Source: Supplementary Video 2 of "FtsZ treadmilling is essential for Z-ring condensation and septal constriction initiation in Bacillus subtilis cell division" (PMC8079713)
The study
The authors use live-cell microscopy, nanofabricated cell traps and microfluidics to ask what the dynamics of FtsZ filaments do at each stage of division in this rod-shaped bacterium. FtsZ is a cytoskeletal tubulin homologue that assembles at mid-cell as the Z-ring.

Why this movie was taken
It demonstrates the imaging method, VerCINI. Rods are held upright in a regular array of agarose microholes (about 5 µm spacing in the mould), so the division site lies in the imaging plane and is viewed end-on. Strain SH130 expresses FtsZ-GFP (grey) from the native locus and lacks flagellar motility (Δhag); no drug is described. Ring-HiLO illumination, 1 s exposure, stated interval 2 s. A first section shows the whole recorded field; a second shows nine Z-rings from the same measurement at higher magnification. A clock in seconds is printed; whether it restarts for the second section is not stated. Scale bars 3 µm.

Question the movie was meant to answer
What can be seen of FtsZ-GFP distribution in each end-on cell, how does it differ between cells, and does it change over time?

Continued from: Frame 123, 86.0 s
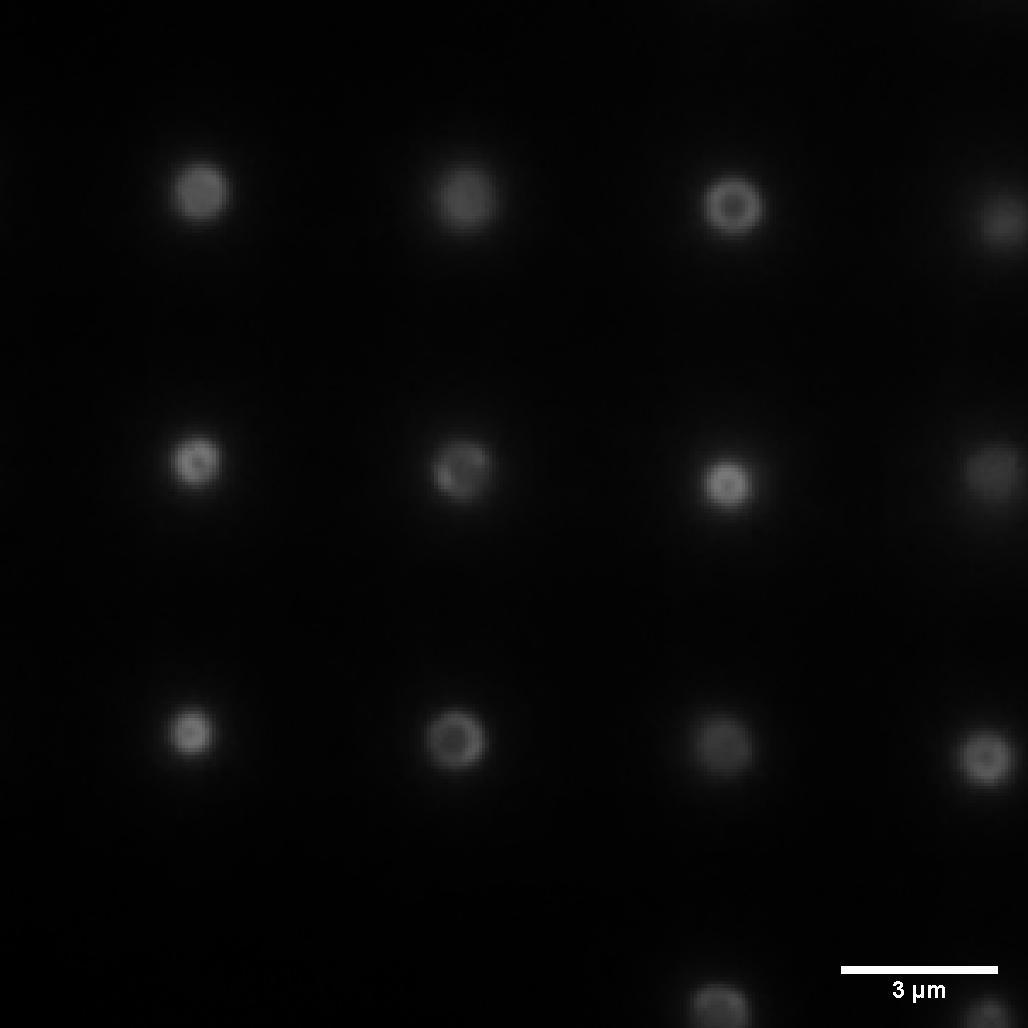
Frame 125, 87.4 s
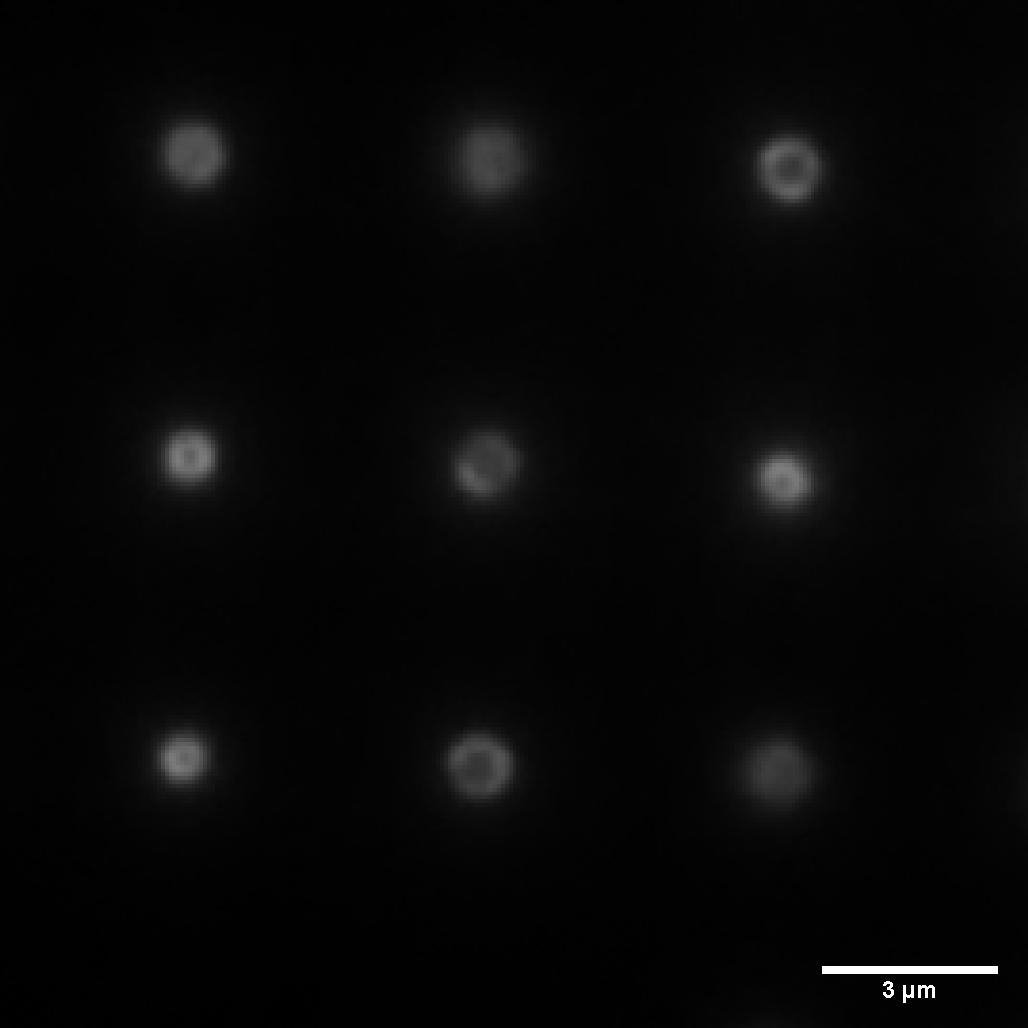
The two FtsZ clusters in the sparse Z-ring between the constricting septa now behave differently. The one on the upper shoulder dims toward the level of the surrounding envelope, while the one on the opposite flank stays bright in every frame and ends as a short arc. About 8 exposures pass, enough at 30 nm/s for 0.24 µm by the clock's pace or 0.5 µm at the stated 2 s interval, so the shoulder cluster could not have treadmilled across the cell to join the other. More likely, each cluster gains and loses subunits independently, or the shoulder filaments moved slightly out of focus. The shoulder has faded and returned before, so this need not be lasting disassembly. The flank cluster is the better supported of the two.

The other sparse ring's heavier arc softens, leaving more even coverage, a change close to the noise. Full-width rings remain about 1.1 µm across, and the septa keep their size and faint dark centres. The diffuse cells still form no ring in focus.

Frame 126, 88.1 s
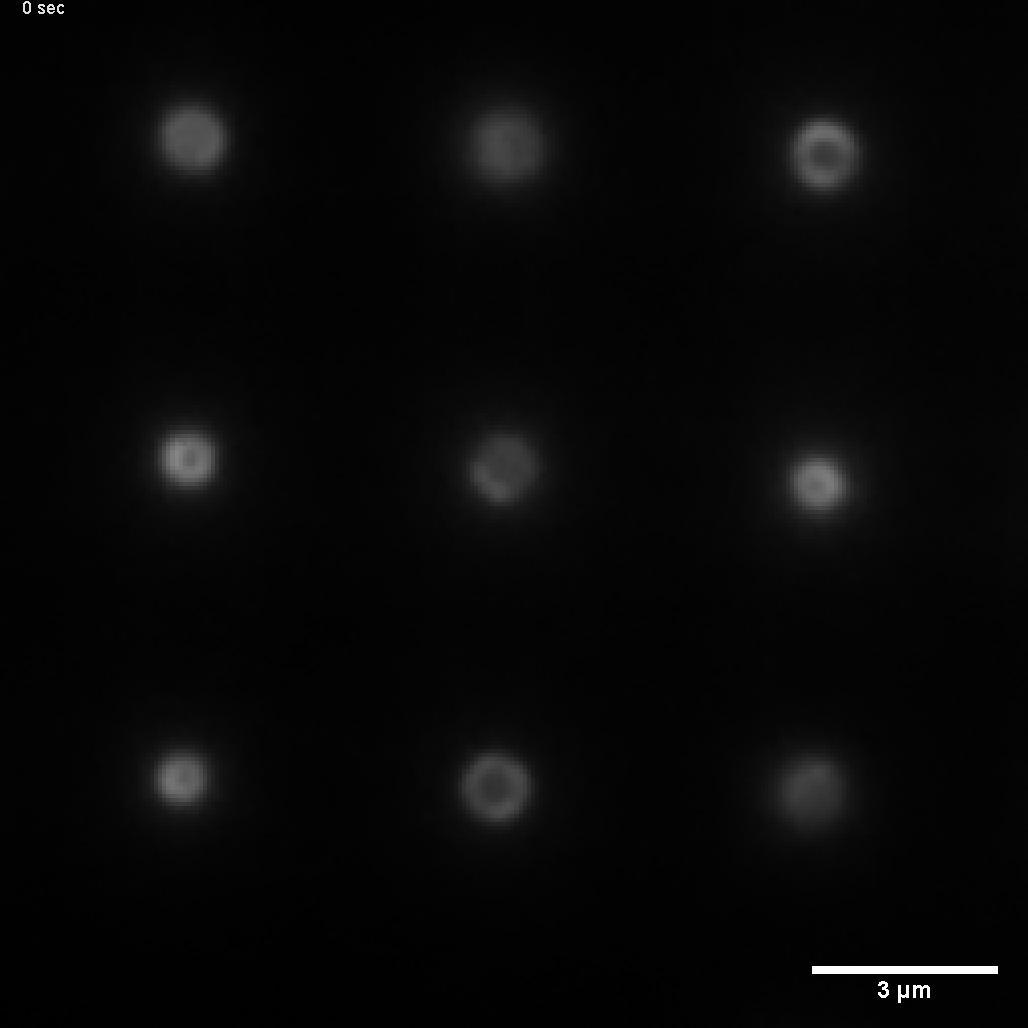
The sparse Z-ring between the constricting septa still carries FtsZ along its lower flank, but the arc is weaker and has spread toward the lowest part of the ring, while its shoulder stays thin. Filaments treadmilling away from the flank, or new ones assembling beside it, could both do this. The printed clock reads 0 s here, but the FtsZ patterns and the bleached brightness of all nine cells continue those of the previous view, and the enlargement only grows by its usual step. This is therefore the last view of the enlarging sequence, about four exposures after the one before, and not a new starting point.

The two full-width rings look more even around the envelope, a shift close to the noise, and remain about 1.1 µm across after allowing for magnification. The narrow septa keep their size and faint dark centres, and the diffuse cells show no clear ring. Sparse, complete and constricting states are all still present side by side.

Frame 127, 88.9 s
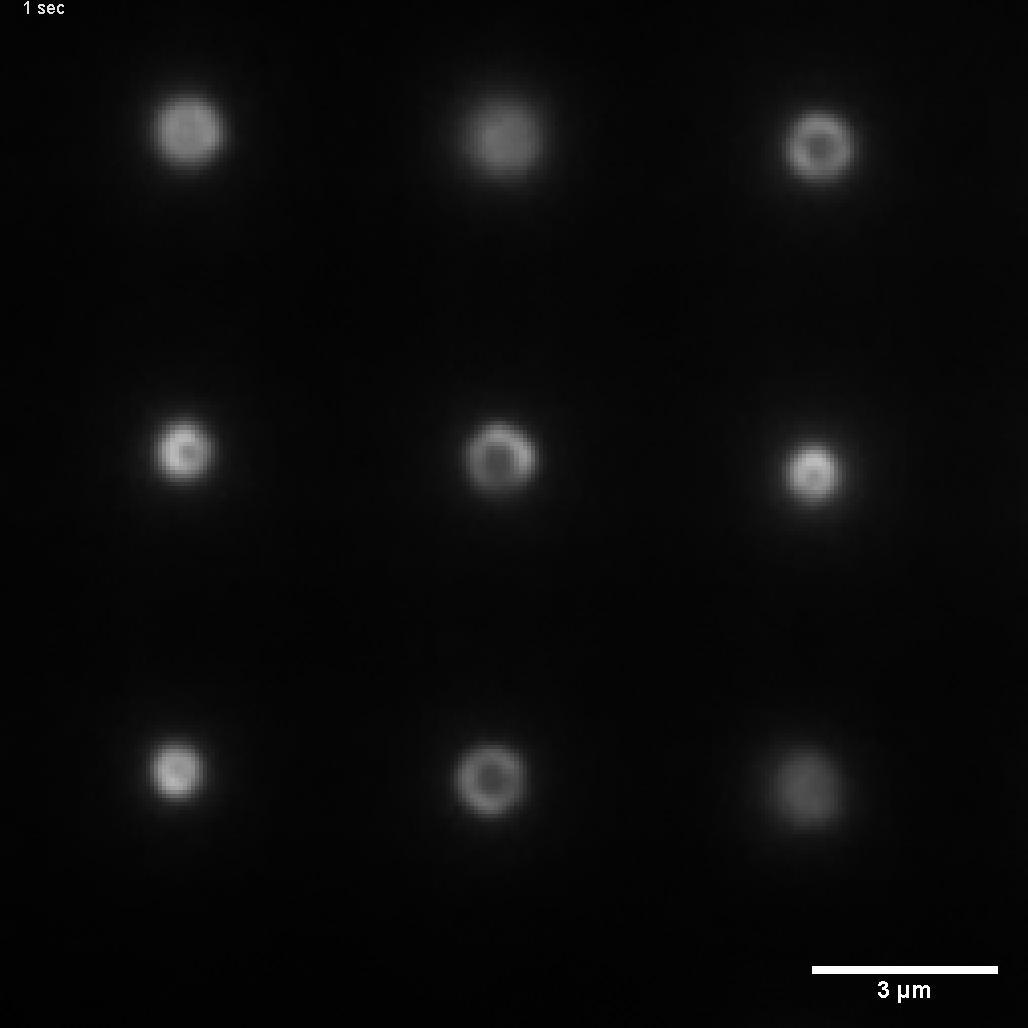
The recording has jumped back to its first exposure, so this difference is not one second of FtsZ dynamics. The FtsZ patterns of the rings match the opening whole-field view, FtsZ-GFP is back to its less bleached level in every cell at once, and all nine cells are displaced together, which independent filament assembly would not produce. The section that starts here therefore shows the same cells and moments again at higher magnification, with a clock that runs one count ahead of the first.

The sparse Z-ring between the constricting septa carries FtsZ along its upper shoulder and adjacent flank, opposite the previous arc, as it did at the start. It also has a clear rim and a dark centre, which the bleached view had almost lost, so its ring held more FtsZ early in the recording.

Full-width rings (about 1.1 µm) and narrow septa match in size between the two views, so constriction is undetectable over the roughly 200 exposures that separate them. This view is the true baseline for timing.

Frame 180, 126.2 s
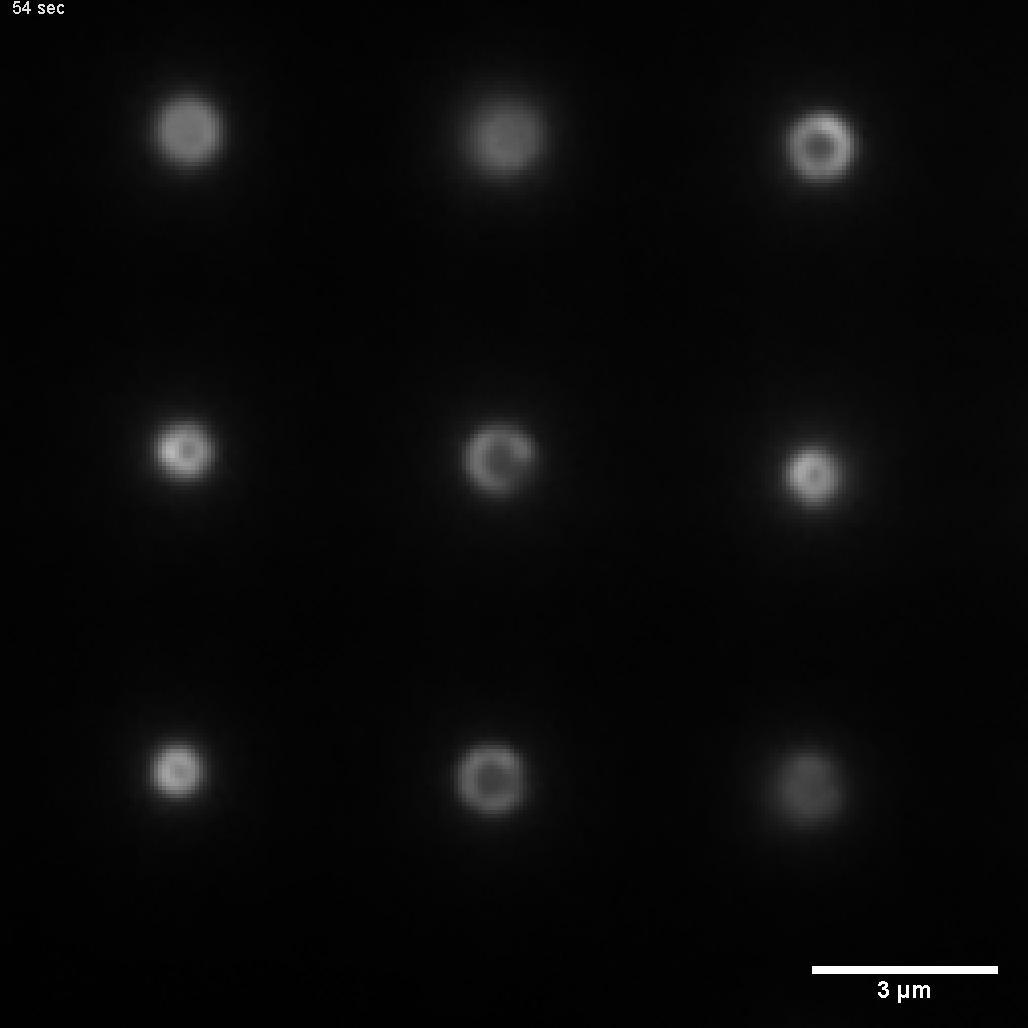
FtsZ is redistributed around the wide rings over these 53 clock seconds, while each cell keeps its division state. The clearest movement is in a full-width ring next to the sparse one: its heaviest arc slides clockwise from low on one flank to the upper shoulder of that flank between about 7 and 20 s, and coverage then becomes strongest on the opposite shoulder by about 35 s. The slide covers roughly 40 to 60 nm per exposure. At the stated 2 s interval that is 20 to 30 nm/s, close to treadmilling rates reported elsewhere; by the clock alone it would be twice as fast.

In the sparse Z-ring between the constricting septa, the heavy coverage on the upper shoulder and adjacent flank gives way to a more even annulus, then a brighter opposite shoulder by 27 s. It ends as a broken ring, densest along the far side, with a separate focus near the original shoulder and a gap beside it. At about 30 nm/s filaments could travel 1.6 µm by the clock, more than half the circumference, but here no single patch is followed, so separate clusters turning over remain possible.

Another full-width ring brightens by nearly a fifth despite bleaching, while diffuse cells dim slightly. It has probably gained filaments, though a small shift into focus could contribute. Ring and septum diameters do not measurably change.

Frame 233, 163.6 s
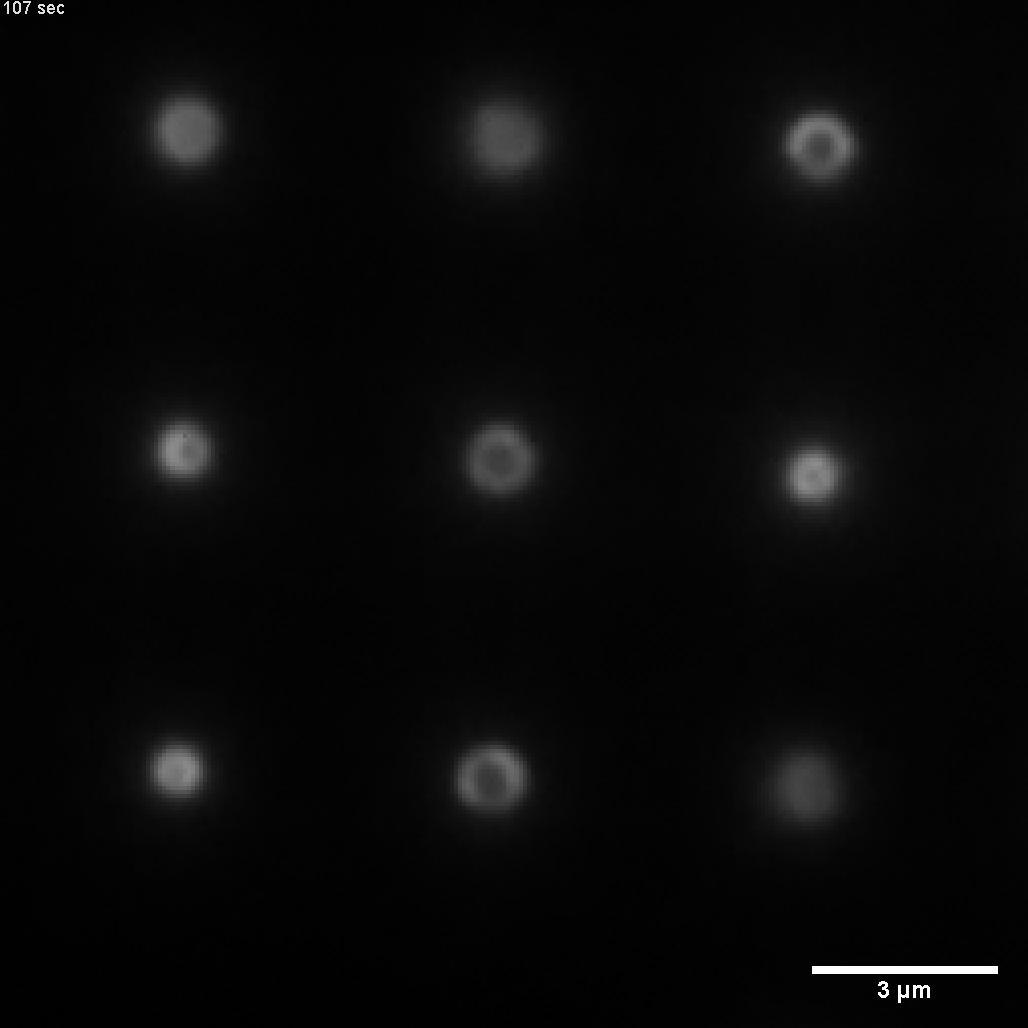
The sparse Z-ring between the constricting septa closes its gap over these 53 clock seconds, as its FtsZ spreads around the envelope. The gap stays in one place until about 76 s, with coverage strongest on the side away from it and over the top. By about 80 s the thin stretch has shifted clockwise to the lowest part of the ring; it remains there until about 92 s and is filled by about 100 s, leaving a dimmer, nearly even annulus. The gap spanned roughly 0.5 µm, so filaments treadmilling at about 30 nm/s could cross it in under 20 s. Its edge moved as if filaments advanced into it from one side, but new filaments assembling there would look the same. The dimming, partly bleaching, suggests redistribution rather than a denser ring.

The other sparse ring becomes patchy near 72 s, evens out, then ends with stronger arcs on both flanks, despite general fading, so it may have recruited FtsZ locally. The full-width ring that brightened earlier loses some signal, which weakens the case for lasting condensation. The septa keep their size, and the diffuse cells form no ring in focus.

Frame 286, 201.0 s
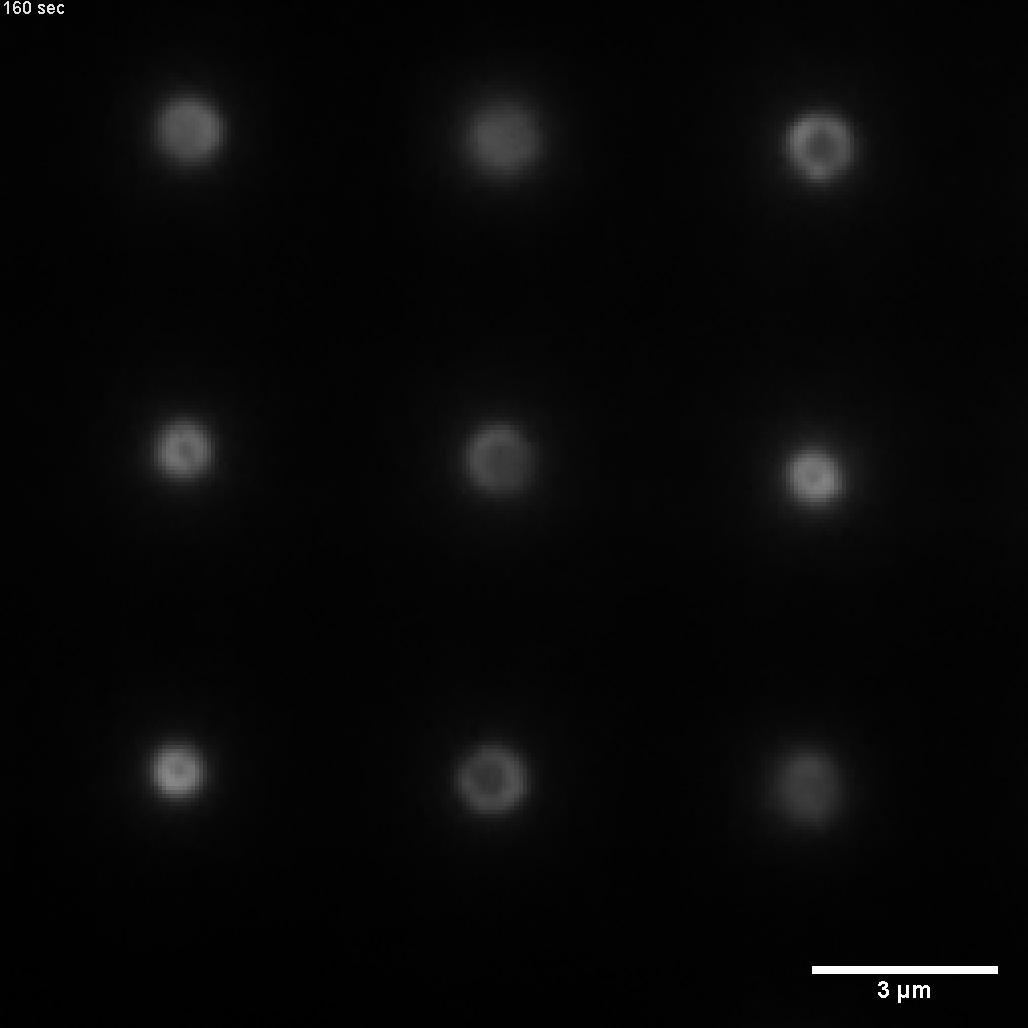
The sparse Z-ring between the constricting septa fails to keep its even coverage and again becomes lopsided. FtsZ gathers as a patch low on one flank by 116 s, spreads out more evenly, then forms an arc on the upper shoulder of that flank, which stays near one site from about 134 s. By 160 s a dim crescent remains there, while the opposite side has almost lost its rim. Treadmilling at about 30 nm/s could move filaments from the lower to the upper position in this time, but the patch is not seen crossing between them, so loss and new assembly fit better. The ring's earlier gap closure was therefore temporary.

The wide ring that ended with two strong flank arcs loses them, passing through changing patches to a dimmer, more even annulus, which weakens the case for lasting recruitment. One septum carries more FtsZ on one side from about 137 to 153 s, then evens out without measurably narrowing, so dense septal rings also fluctuate. An edge focus in a diffuse cell holds nearly one site from about 132 to 152 s, brightest near 140 s, and then fades, so filaments can gather at the membrane for some 20 s without maturing into a ring in focus.

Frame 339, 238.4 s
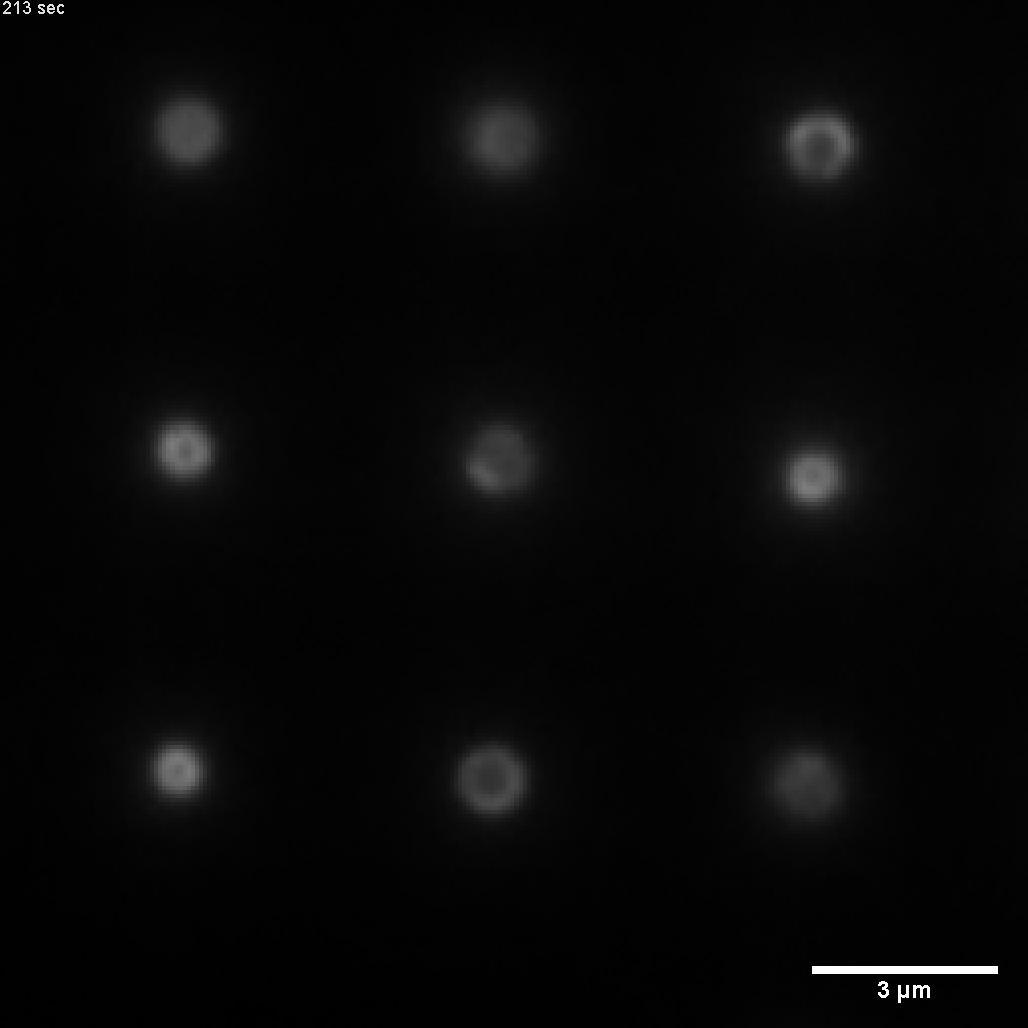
FtsZ first sits as two nearly static clusters in the sparse Z-ring between the constricting septa, and then one of them travels. The crescent fades to a dim rim by 169 s, and by 187 s two patches stand on roughly opposite sides of the envelope. The upper one weakens, while the lower-flank patch is strongest near 192 s. From about 196 to 206 s it slides to the lowest part of the ring, which is why the flank itself is faint at 204 s, and by 213 s the dense signal is back on the flank. The outward slide is about 45 nm per exposure, some 20 to 25 nm/s at the stated 2 s interval, as expected of treadmilling. The return could be reverse-moving filaments or fresh assembly at the flank.

One clear full-width ring also becomes lopsided. An arc on one upper shoulder at 195 s moves clockwise over the top and reaches the opposite shoulder and side by about 210 s, as a second patch low on the ring fades. At some 60 nm per exposure this again fits treadmilling near 30 nm/s if exposures are 2 s apart, so even an established ring can become uneven through moving filaments. The septa keep their width and the diffuse cells form no lasting ring, amid gradual dimming that is probably bleaching.

